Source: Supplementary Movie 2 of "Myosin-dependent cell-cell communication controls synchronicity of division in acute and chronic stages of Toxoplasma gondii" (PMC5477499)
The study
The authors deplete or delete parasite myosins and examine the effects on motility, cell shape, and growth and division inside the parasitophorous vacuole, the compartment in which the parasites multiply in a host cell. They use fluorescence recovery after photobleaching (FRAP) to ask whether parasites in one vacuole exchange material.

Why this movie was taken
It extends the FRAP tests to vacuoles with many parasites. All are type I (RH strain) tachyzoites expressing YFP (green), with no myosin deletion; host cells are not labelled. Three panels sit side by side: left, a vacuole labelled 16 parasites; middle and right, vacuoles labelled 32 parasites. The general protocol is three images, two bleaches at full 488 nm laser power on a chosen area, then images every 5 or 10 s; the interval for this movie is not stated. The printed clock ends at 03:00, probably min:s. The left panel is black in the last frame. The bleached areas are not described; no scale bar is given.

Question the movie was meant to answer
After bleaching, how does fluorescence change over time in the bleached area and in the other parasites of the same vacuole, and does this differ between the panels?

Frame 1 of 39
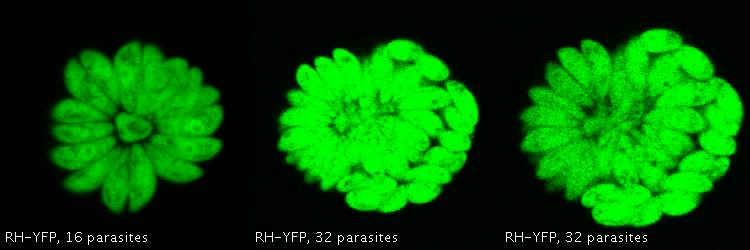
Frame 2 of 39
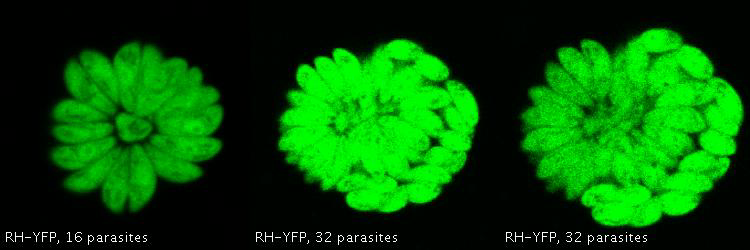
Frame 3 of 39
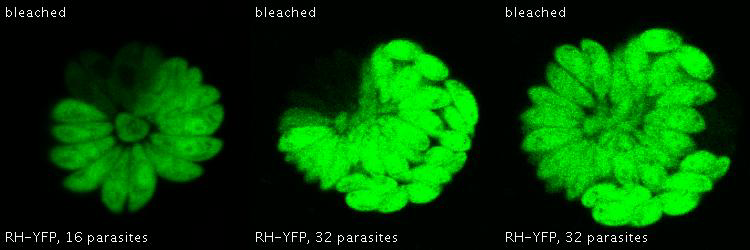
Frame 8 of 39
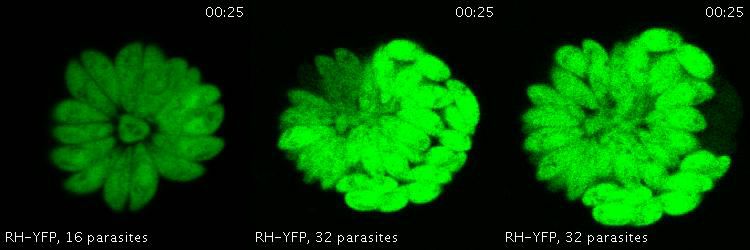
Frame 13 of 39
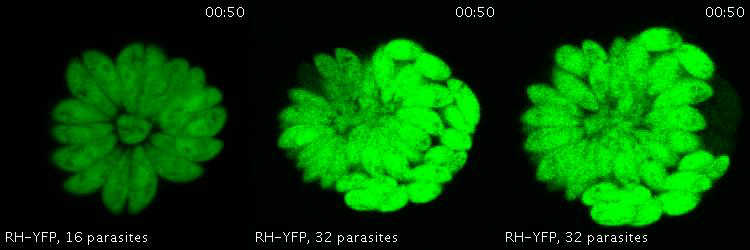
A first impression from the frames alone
A sharp, persistent YFP boundary divides the large vacuole into at least two cytoplasmic pools. Frames: bleaching part of the rosette (middle) drains the rosette, while the touching rim shows no clear loss. Bleached rim parasites (right) stay dark for 3 min beside bright rosette parasites and bright unbleached rim parasites. The right panel already starts with a rosette-wide dimness that stops at the rim. Knowledge: sister tachyzoites can share cytosol through basal connections. Inference: the boundary may be a lineage border where an early division lost its link, with later divisions on each side staying joined. The bleached rim group is also cut off from the rest of the rim, so the rim itself may hold several pools. A competing reading is that the crescent is a second vacuole pressed against the first, which would make the 32 label a sum of two clones.

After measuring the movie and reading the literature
Crowded parasite vacuole: rim cells do not share
In one crowded vacuole of the parasite Toxoplasma, cells in the central rosette share their fluorescent fluid, unevenly, while cells squeezed along the rim show no detectable exchange over three minutes, as the authors already reported and plotted.

Sister tachyzoites normally share cytosol through their basal ends. The question is whether this large vacuole holds separate pools. It is one vacuole, filmed twice at two zooms (r = 0.995). No membrane marker, lineage history or second plane exists, so the cause of any boundary is untested.

Rosette bleached: bleached cells refill, and unbleached rosette cells lose signal. Using a measure that resists clipping, 4 of 4 left, 3 of 3 bottom and 4 of 5 right-half cells fall, but only 5 of 12 rim cells, with no net change. Rim bleached: 3 of 3 cells stop at 0.15-0.19 of their start, while 9 of 9 unbleached rim cells end at 0.97-1.00. As a control, the 16-cell vacuole drains evenly, 0.70-0.78 in every sector.

So the first reader's border between rosette and rim holds, for exchange over three minutes. 'Sharp' is too strong. The loss is large on the left (10-21%) and small on the right (0-6%), where the step to the rim is only a few percent. The starting dimness of the second recording is graded in the same way, 190 to 223.

Several measurements went against a clean picture. Brightest-spot means separate only the left cells from scatter. Fixed-spot intervals for right half and rim overlap slightly, and the profile across the rosette is uneven. In the second recording the right half keeps falling, 237 to 219 in 5 of 5 cells, which slow mixing, focus drift or weak exchange with the rim could each cause.

Loss of connections in a crowded vacuole is the best explanation, about 70%. A second vacuole pressed on the first, about 25%, would fit the middle panel, but the bleached rim cells also fail to exchange with other rim cells, so it is not enough alone. The lineage idea is untested. Absent fast exchange also does not prove an absent link: CAP mutants lack it yet stay joined by thin tubes.

The result is in the source paper. Its text says connection is partly lost where the rosette is compromised, citing this movie, and Supplementary Fig. 5b plots both recordings. The reply to reviewers says the same; Fig. 6 covers smaller vacuoles. Incomplete sharing in wild type was later counted elsewhere. What remains is a gradient inside one rosette. Unsaturated bleaching of each half in turn, with a vacuole-membrane marker, would test it.

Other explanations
1. The crescent is a second vacuole (or more than one) pressed on the first, about 25%. For: rosette cells lose signal and rim cells do not, as a membrane at the border would give; the paper finds no exchange between vacuoles in one host cell. Against: one extra vacuole does not explain why 3 bleached rim cells stay dark beside 9 bright ones, so links inside the rim must be missing too; the authors label it one 32-cell vacuole. Not excluded.

2. Clipping hides rim loss, about 5% as a full explanation. Against: the 10th percentile and the clipped fraction reveal loss in rosette cells clipped as heavily (0.56-0.85) but not in the rim; the dark plateau in the right panel cannot come from clipping.

3. Slow diffusion along a long path. Likely for the right half of the rosette (about 60%): its loss is small but consistent, and it still falls in the second recording. Unlikely for the bleached rim cells, which stop rising at about 30 s. This can hold together with the best explanation.

4. Lineage border from an early lost link: untested, about 15%, inference only; a possible cause within the best explanation.

5. The small 15-to-33 rise in bleached rim cells: refill from unbleached depths of the same cells, or dye recovery. Undecided; the Movie 1 control clips low values.

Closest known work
Nearest: PMC5477499 (source; opened in passages, with Supp. Fig. 5 and Fig. 6): same vacuole, same result, plotted. Left over: the left-to-right gradient inside the rosette, and the untested lineage idea.

PMC6147133 (FRAP passages opened): wild-type and ash4-deletion vacuoles recover from all, one or no other parasite; nearly 30% of vacuoles of either strain fail. Same: incomplete sharing, including wild type. Differs: outcome classes, not a map of a 32-cell vacuole.

PMC6785269 (FRAP passages opened): CAP mutants exchange fast only between neighbours, yet FIB-SEM shows all cells joined by thin tubes. Differs: mutant, FRAP on 8-cell vacuoles. Warns that no fast exchange is not proof of no link.

PMC6372287 (FRAP passages opened): in a few FRM3-deletion vacuoles neighbours lose signal unevenly. PMC5375643 (FRAP passages opened): wild-type recovery, none without actin.

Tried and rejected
My first draft said the border of exchange runs inside the rosette and that the quiet right half speaks against a second vacuole. The per-cell test went against this: right-half cells do lose a little and the rim shows no net loss, so I withdraw both points and raise the second-vacuole rival to 25%. Also rejected: two different vacuoles in the two panels; repeated frames; clipping as the full cause; general fading, since the rim shows no net loss in the same frames. Not reliable: flow-registered ratio maps where a cell goes dark; fixed ROIs, where cell movement adds scatter; brightest-spot means, which are heavily clipped in the rim (0.24-0.92 late). Part of the early loss on the left is halo from the bleach (mean 242 to 231 already at frame 3); the fall continues afterwards to 196.

